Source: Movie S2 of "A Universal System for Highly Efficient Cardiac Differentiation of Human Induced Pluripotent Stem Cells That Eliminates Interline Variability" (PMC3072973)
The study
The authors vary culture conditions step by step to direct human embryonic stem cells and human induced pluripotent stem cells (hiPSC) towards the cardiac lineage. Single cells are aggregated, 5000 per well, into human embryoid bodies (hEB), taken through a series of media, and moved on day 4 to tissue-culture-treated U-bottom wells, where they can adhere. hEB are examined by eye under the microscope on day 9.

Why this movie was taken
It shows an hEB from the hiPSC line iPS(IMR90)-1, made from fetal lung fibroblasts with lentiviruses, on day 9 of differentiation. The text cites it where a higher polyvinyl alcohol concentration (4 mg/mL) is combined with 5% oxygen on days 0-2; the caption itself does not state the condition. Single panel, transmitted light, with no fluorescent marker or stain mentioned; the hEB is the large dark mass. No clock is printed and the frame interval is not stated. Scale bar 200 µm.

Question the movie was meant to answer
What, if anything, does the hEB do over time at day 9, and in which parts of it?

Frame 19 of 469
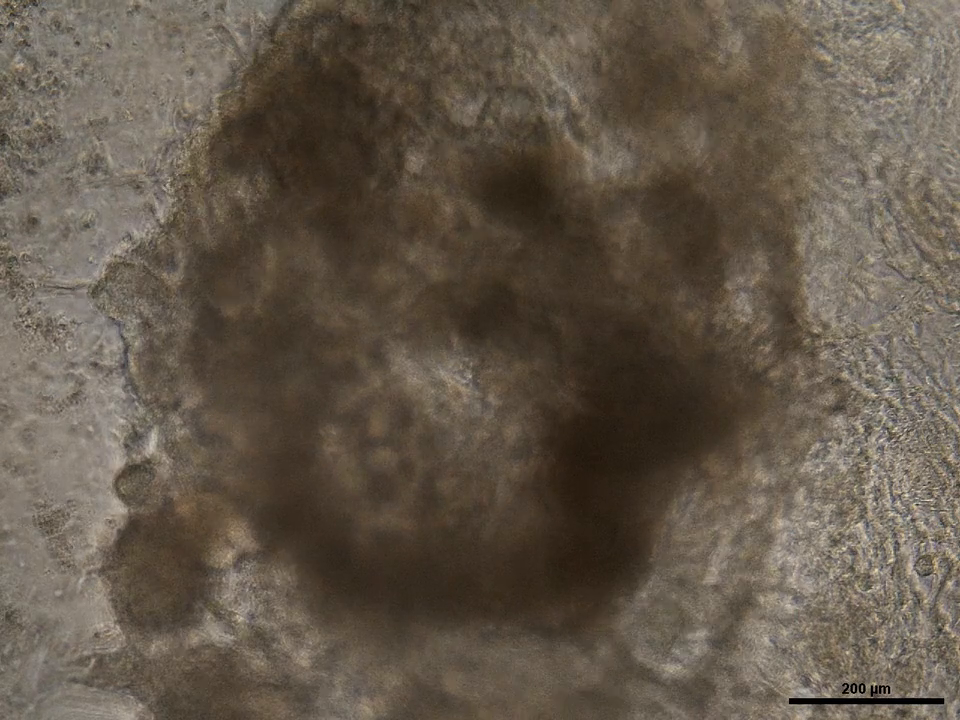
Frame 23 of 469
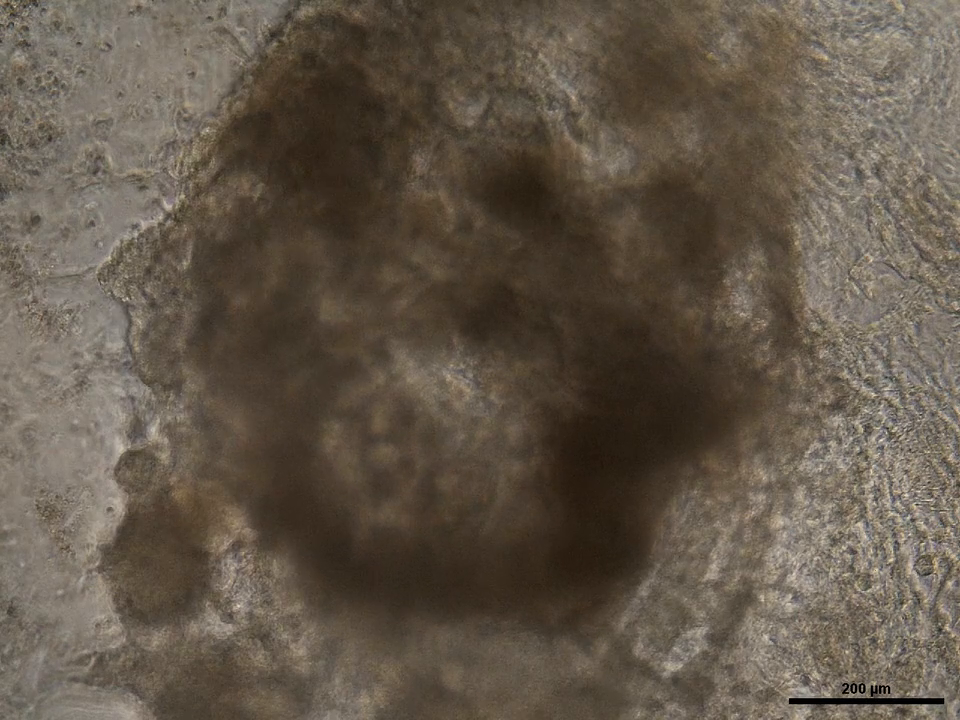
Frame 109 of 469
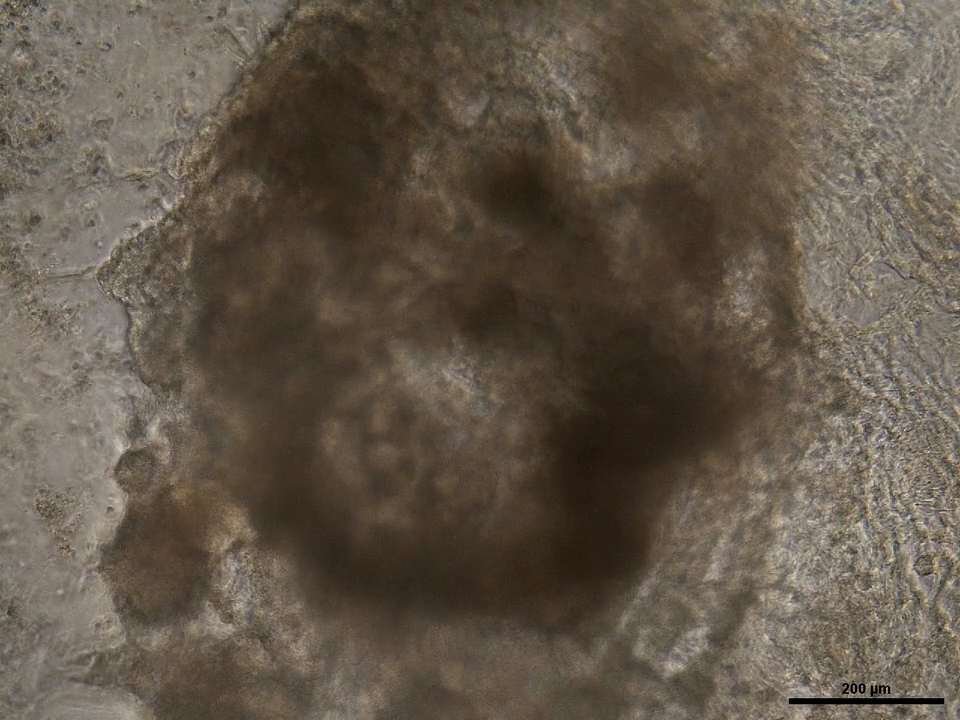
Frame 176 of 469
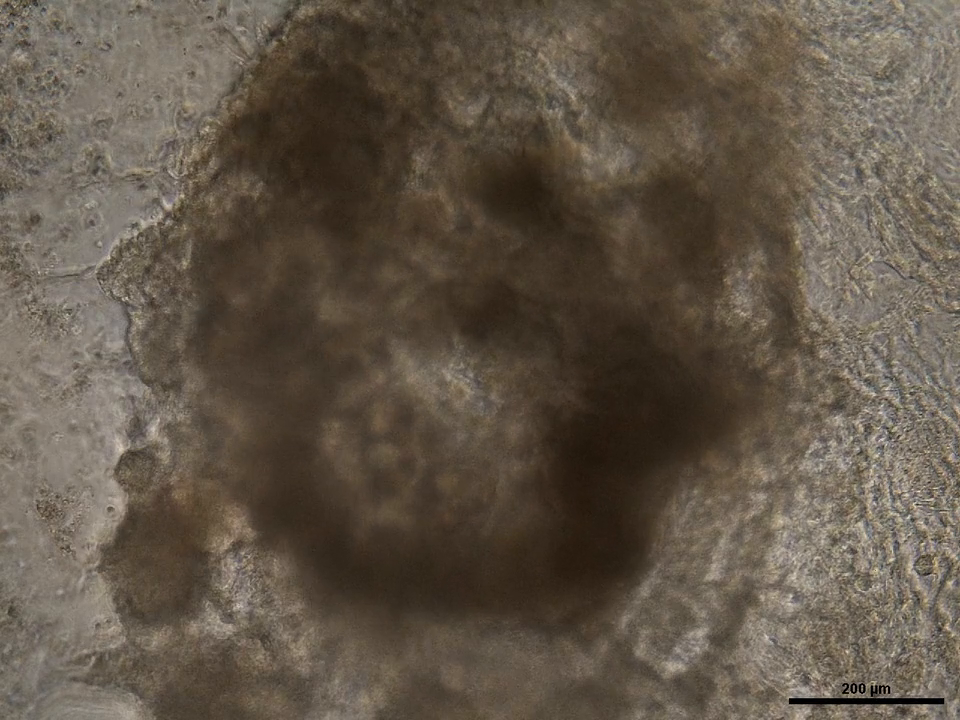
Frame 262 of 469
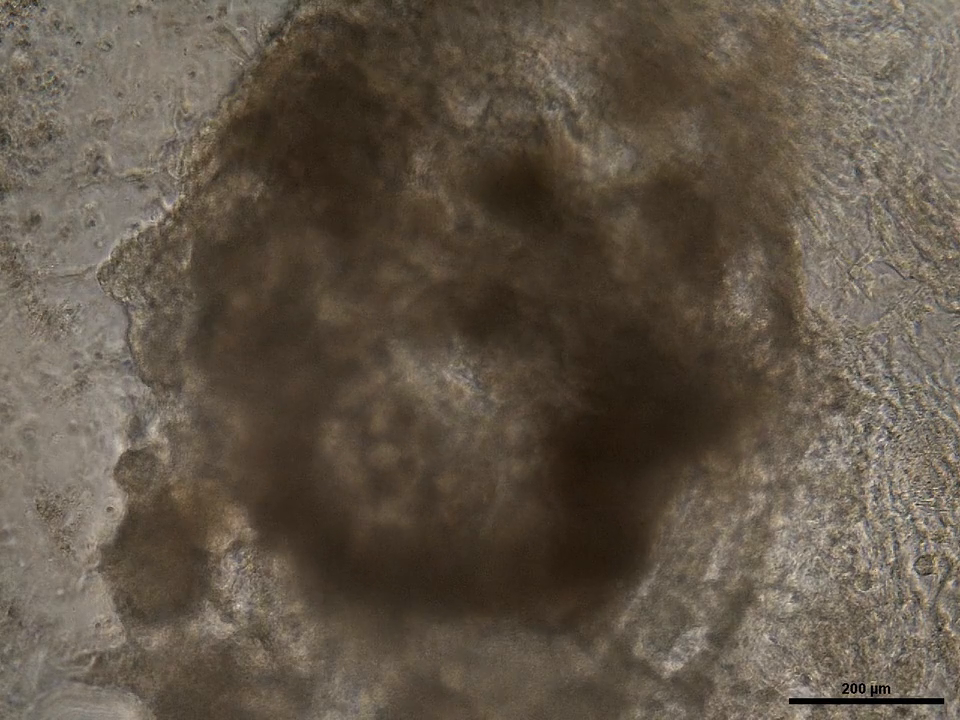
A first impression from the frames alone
The folds' lead over the flank is resolved in most early beats but seldom in late ones. Seen in frames: the folds move first in 11 of the 14 scored contractions up to about frame 327 (those near 83, 150 and 240 are the exceptions), but in only one of the six from 346 to 460 (the one at 414). The folds never move second. Inference: the delay between the two regions may be shortening within the recording, through faster conduction, a shift of the pacemaker site or stretch-dependent recruitment. The pooled count of 12 in 20 in the notes hides this ordering. The alternative is stroboscopic: a delay close to the sampling step can be caught or missed in runs as the beat phase slips against the camera.

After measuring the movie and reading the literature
One side contracts first, by a steady lead
In this one beating clump of heart-like cells, one edge starts nearly every contraction slightly before the opposite edge, and the apparent loss of that lead in later beats is most likely due to when the slow camera caught each beat and how movement was scored, not a change in the tissue.

This embryoid body beats about every 22 file frames, and its two sides do not start together. The translucent folds at lower right have the earlier fitted time in 20 of 20 beats, by intensity and by optical flow; beat 83, next to a freeze in the file, is practically a tie, leaving 19 of 20 with a measurable lead. The lead is about 1.3-1.5 file frames. The reader was right that the folds never come second.

The claim at issue is that the lead fades late. I find no support for it, though the tests are not decisive. The movie renews its image only about every second frame, with longer holds before some upstrokes, so the lead is shorter than the sampling step. The fitted lead averages 1.84 frames in 14 early and 1.84 in 6 late beats by intensity; optical-flow medians are 1.39 and 0.99 (p=0.30), and neither slope falls. In late beats called 'together' the folds have visibly shifted while the flank is still at rest, as at frames 368, 390 and 434.

The reader's tally is real at one threshold: by half motion the folds are first in 10 of 14 early and 1 of 6 late beats. At 10% of motion it is 11 of 14 and 5 of 6; intensity at 20% gives 6 of 14 and 6 of 6. Sampling phase explains much of this: 6 of 6 late beats but 3 of 14 early ones were sampled within one frame after the flank's half motion, and at that phase few beats are resolved in either period (1 of 3 early, 1 of 6 late). In 5 of 5 testable late beats the folds had moved at least as far as early beats predict.

Against my reading: a constant delay passed through the real frame times gives the full half-motion split in at most 5% of simulations, and the reader's exact split in under 1%. With realistic jitter a halved late lead would be detected in only 45% of runs. Intensity fits exclude halving; optical flow does not.

The cause of the steady lead is untested. Spreading activation is the likely source (inference): the paper maps such waves in other embryoid bodies and organoid electrode maps show similar order. Yet in cardiomyocyte sheets contraction order need not follow electrical order. Movie S1 shows a small fixed-sign offset in 12 of 12 beats.

Verdict: in this one embryoid body the lead is real; its late loss is most likely a sampling and scoring artefact, and faster conduction or a pacemaker shift is not supported.

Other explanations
1. Real shortening of the delay (faster conduction, pacemaker shift, stretch recruitment): about 8%. For: the stationary-delay simulation seldom gives the full split, limited power, lower optical-flow late median. Against: equal intensity means, non-negative slopes, 5/5 phase-matched late beats not shortened. None of the proposed mechanisms can be tested in this movie.
2. Real but non-trending beat-to-beat jitter in delay that adds to the sampling effect (for example 414 against 103, 215, 325): about 10% as the main cause. Jitter alone did not raise the probability of the split, and irregular capture or held images give the same signature.
3. The lead itself is an artefact of intensity saturation: about 5%. Against: optical flow gives the same sign and it is visible in frames.
4. Source of the steady lead is passive pulling or regional differences in excitation-contraction interval rather than activation order: about 30%, cannot be tested from motion alone.

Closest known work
Nearest: PMC3072973 (source; passages and figures opened). Same: waves of activation crossing the same kind of EB. Differs: dye maps, largely field-paced, other lines; no mechanical order in Movie S2.
PMC11838751 (passages opened): isochrone maps of spontaneously beating cardiac organoids with activation order compared across beats in a 1-minute recording. Same: repeated order from one site. Differs: electrodes at kHz sampling.
PMC7511828 (passages opened): hiPSC-cardiomyocyte sheets in which the order of contraction need not follow electrical order. Same: regional order of motion. Differs: monolayers.
PMC7720908 (abstract opening only): temporal aliasing in microscopy.
Left as new: only that this particular movie shows a fixed folds-first order; no new kind of result.

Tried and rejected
First-image scoring at thresholds of 10-70%: early/late counts swing from 6/14 v 6/6 to 10/14 v 1/6, so the score is unusable. Linear interpolation per beat: no significant early/late difference at 15, 30 or 50%; at 15% the late lead tends to be longer, rho=0.41, p=0.07. Bud, lobe, left-fold and top-right regions: no early/late difference. Free-phase simulation with regular sampling never gave the reader's split, but used a 20% threshold and no held images. Simulation without jitter overstated power, replaced by a check. Fisher on the reader's own counts p=0.018, but the split was chosen after seeing the data. Two script runs failed.
Needed and not possible: time-stamped original video and fast voltage or calcium imaging of this EB.

